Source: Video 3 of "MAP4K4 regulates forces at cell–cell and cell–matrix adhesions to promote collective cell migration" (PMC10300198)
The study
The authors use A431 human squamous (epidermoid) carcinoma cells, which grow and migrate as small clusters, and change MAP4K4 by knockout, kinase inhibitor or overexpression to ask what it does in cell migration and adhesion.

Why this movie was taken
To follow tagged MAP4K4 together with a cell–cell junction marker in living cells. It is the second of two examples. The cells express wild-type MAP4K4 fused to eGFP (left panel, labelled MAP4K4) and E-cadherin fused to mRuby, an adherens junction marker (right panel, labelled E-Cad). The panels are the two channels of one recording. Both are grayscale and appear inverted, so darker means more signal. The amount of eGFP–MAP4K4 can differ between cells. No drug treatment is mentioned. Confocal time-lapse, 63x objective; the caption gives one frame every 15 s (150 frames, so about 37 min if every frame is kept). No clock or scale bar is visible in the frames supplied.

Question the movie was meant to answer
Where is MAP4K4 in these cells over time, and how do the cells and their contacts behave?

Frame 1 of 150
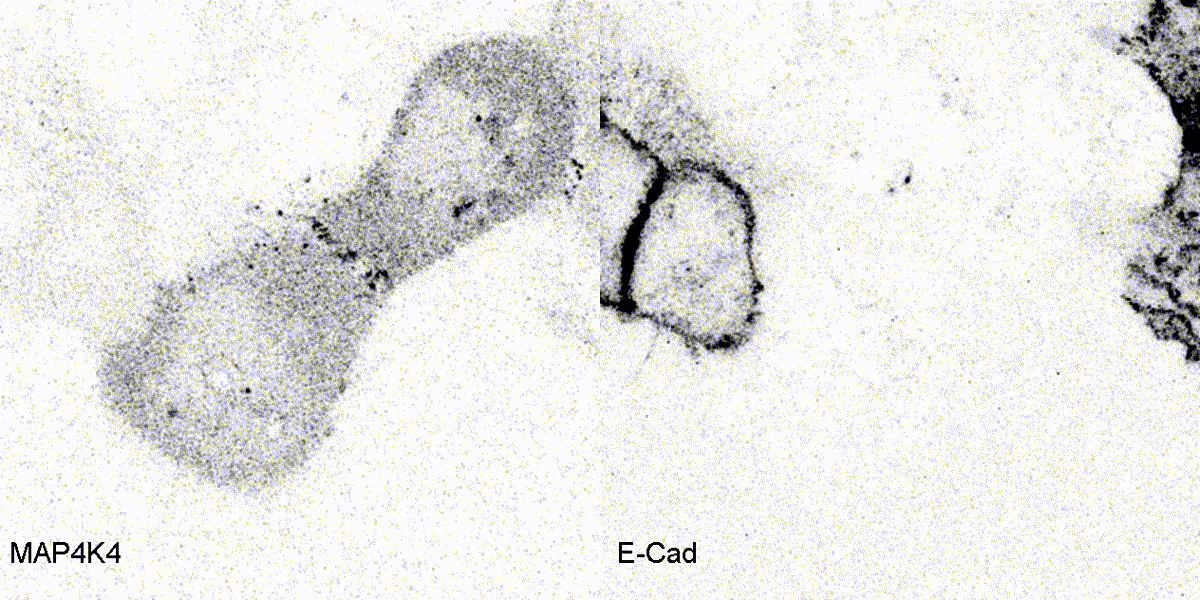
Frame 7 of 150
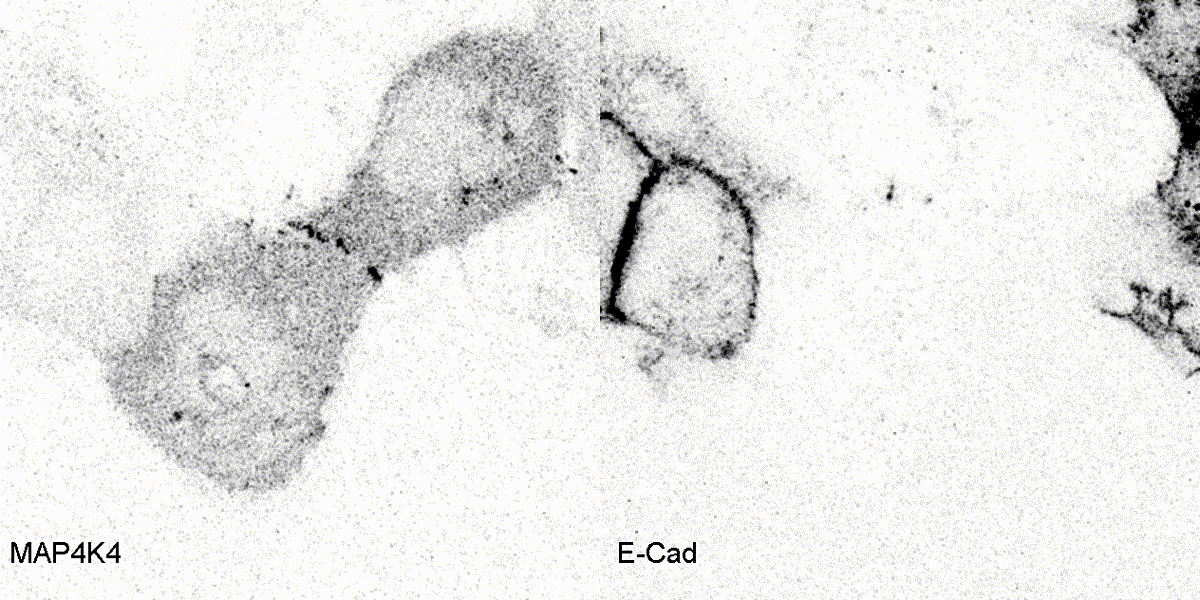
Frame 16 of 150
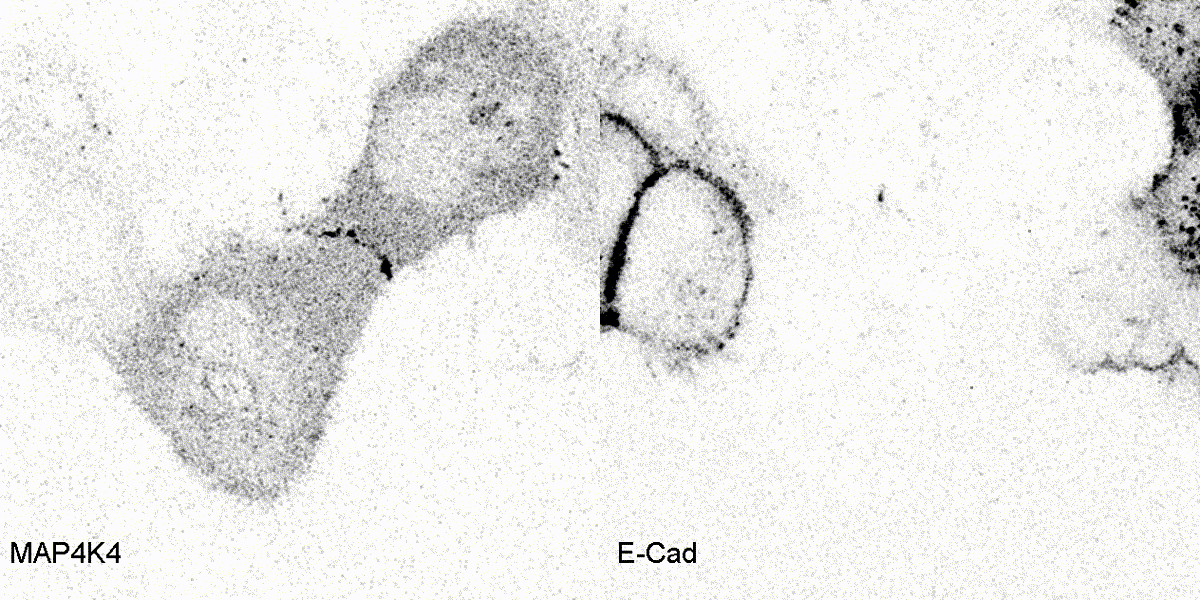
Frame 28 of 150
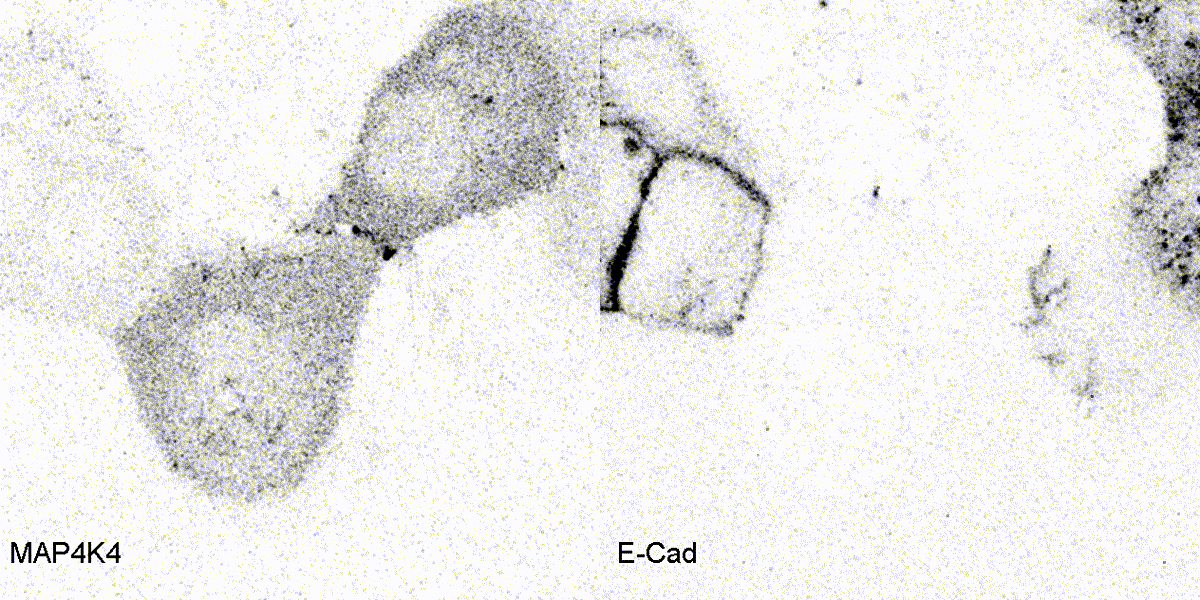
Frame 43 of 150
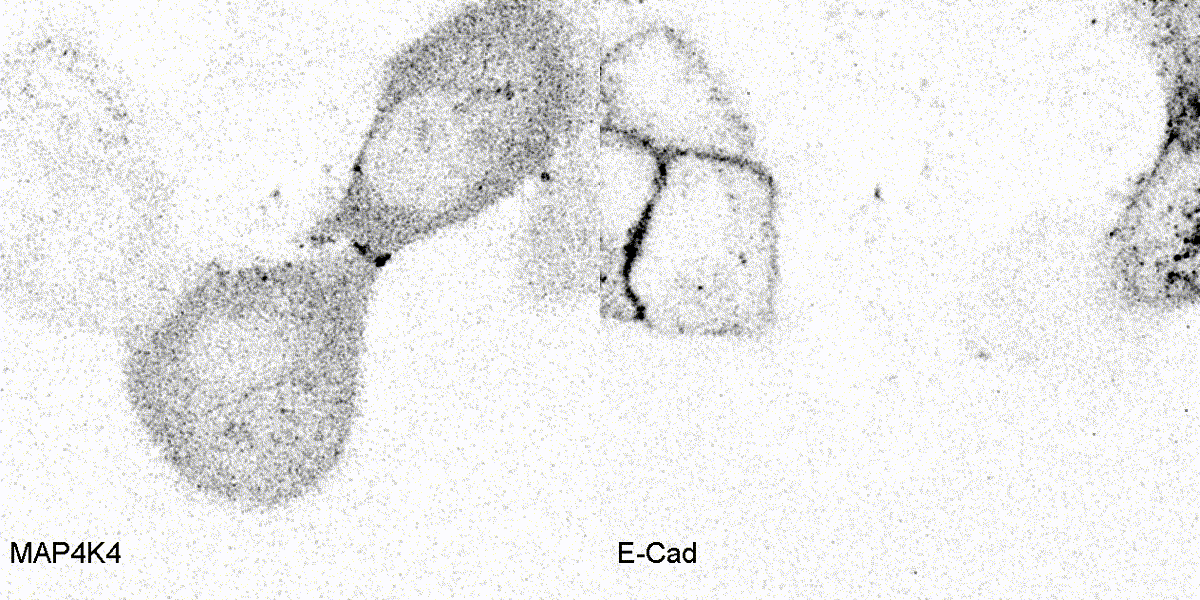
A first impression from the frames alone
Scattered MAP4K4 puncta compact into one dense corner spot before the bridge parts. Frames: about a dozen scattered MAP4K4 puncta at the bridge draw into a line (7-9), then two dense spots (28-47), then one spot at the outer corner (54-56). The spot is gone by 60, as the bridge thins. Tagged E-cadherin is not detectable along the line. Known: contractile cells concentrate load at the edges of a shrinking contact, and MAP4K4 promotes adhesion turnover elsewhere. Inference: MAP4K4 may mark the last load-bearing part of the contact and leave at release. Passive crowding of membrane-bound protein on a shrinking interface would look similar, so integrated intensity matters more than peak darkness.

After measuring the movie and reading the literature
Contact spots are lost; the corner spot last
In one pair of separating cancer cells, spots of the kinase MAP4K4 along the contact mostly disappear, some shift toward the outer corner, and a bright corner patch that was there from the start goes last as the final thin neck closes.

What cannot be tested comes first. There is no membrane marker, tension readout, z-stack or kinase-dead control, neither cell shows tagged E-cadherin above background, and only one contact was measured. Load, mechanism and junctional identity are therefore untested.

Two MAP4K4-rich A431 cells share a contact that narrows and parts. The first reader saw scattered MAP4K4 spots compact into a corner spot that vanishes at release. The sequence of appearances is real: many puncta, a line, then one spot at about frames 55-58, almost gone by 60-62.

Compaction is only partly right. The corner patch is already present at frames 1-5 and its content stays flat, near 45-57k, through frame 50, while the rest of the line falls from 125k to 32k. The two are uncorrelated. The display clips up to half of the corner pixels, but in simulation a doubled corner would be visibly larger, and it is not; a gain of about a quarter could hide.

One measurement went against my first reading of patches fixed in place. The bin beside the corner rises from about 3k to 9k while bins farther in lose about 16k. Some puncta therefore probably shift toward the corner as a gap opens inside the line, but most of the missing signal does not reappear there. Bins near the corner go last, though the order is not strictly monotonic.

Neck width halves at about frame 53 and the corner at 54-59. The patch fades with the last neck, not from a broad contact. Debris, cell edges and red junctions keep similar sharpness, but local lifting of the neck is not excluded.

Video 2 gives 0 of 1 for an outer-corner spot. Its interface puncta are lost group by group and drawn into retraction fibres, the middle group lasting longest. Videos 5 and 6 could not be tested.

The paper states that MAP4K4 accumulates at contacts of detaching cells and shows one such event in Fig 6A; its authors told reviewers that precise recruitment could not be quantified. Fig 5 and Fig S6 show MAP4K4 at junctions and at retraction fibres, leaving both identities open. Punctate junction kinases and dynamic punctate junctions in scattering cells are known. What remains is the order and amounts along a single contact, a modest detail. The decisive test is unclipped 3D imaging of many separations with a membrane marker, a junction marker and kinase-dead MAP4K4.

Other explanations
1. Compaction by passive crowding on a shrinking interface. For: the 15-30 px bin rises about 2.7-fold; total at corner plus neighbour rises about a fifth. Against: total on the line falls by more than half by frame 50 and corner content is flat. As the whole story about 10%; as a contributor, likely.
2. Load-driven enrichment at the last contact. For: the patch does occupy the last part of this contact. Against: corner content does not rise as the neck narrows; no tension measured. Untested, about 10%.
3. Lifting or focus change of the neck. For: one plane, thin neck at the time of fading. Against: other structures stay similarly sharp at frames 46-61. About 10%, not excluded.
4. Retraction-fibre base or matrix-side structure instead of a junction. For: Fig S6A,B shows MAP4K4 there, and in Video 2 the puncta end in fibres. Against: the early line follows the contact. About 10% as sole explanation; may coexist.

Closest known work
Nearest: PMC10300198 (source; opened): MAP4K4 accumulates at contacts of detaching cells, same movie. Left as new: only the order and integrated amounts along one contact.
PMC4059965 (PAK6-IQGAP1; opened, passages): another kinase, punctate at cell-cell boundaries, promoting disassembly; no tracking during separation in the passages returned.
PMC7140442 (EGF-treated IAR-20; opened, passages): linear junctions become dynamic punctate ones that gain zyxin, gaps open, cells detach; no MAP4K4.
PMC3215179 (vinculin, MDCK wound edge; opened, passages): punctate vinculin at tension-bearing contacts; not separation.
PMC6718686 (Misshapen; opened, passages): needed for border-cell detachment, cortical; no such puncta time course in the passages read.
PMC9360036 (STRN3/MAP4K4; opened, passages): mainly cytoplasmic; no junction time course in the passages read.
PMC6481720: abstract only, a lead.

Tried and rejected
Rejected: a conserved total; a doubled corner (simulation); spot leaving a still-broad contact; gross defocus, duplicate frames; E-cadherin absence as evidence. Withdrawn from my first draft: "no detectable transfer" and "patches fixed in place", because the 15-30 px bin rises; and strict inside-to-outside unzipping, because the bin order is not monotonic and the gap opens inside the line. Video 2: an absolute-threshold count was unreliable beside bright cytoplasm; top-hat by group fell 66k to 0.4k by frame 37 (right), 37k to 7k by 57 (middle), 13k to 0 (left), but mixes movement between boxes with loss. A second contact, at the upper cell's right edge in Video 3, was inspected: small puncta fade, a faint spot appears by frames 45-60, no separation resolved; not counted. Videos 5 and 6 too coarse.

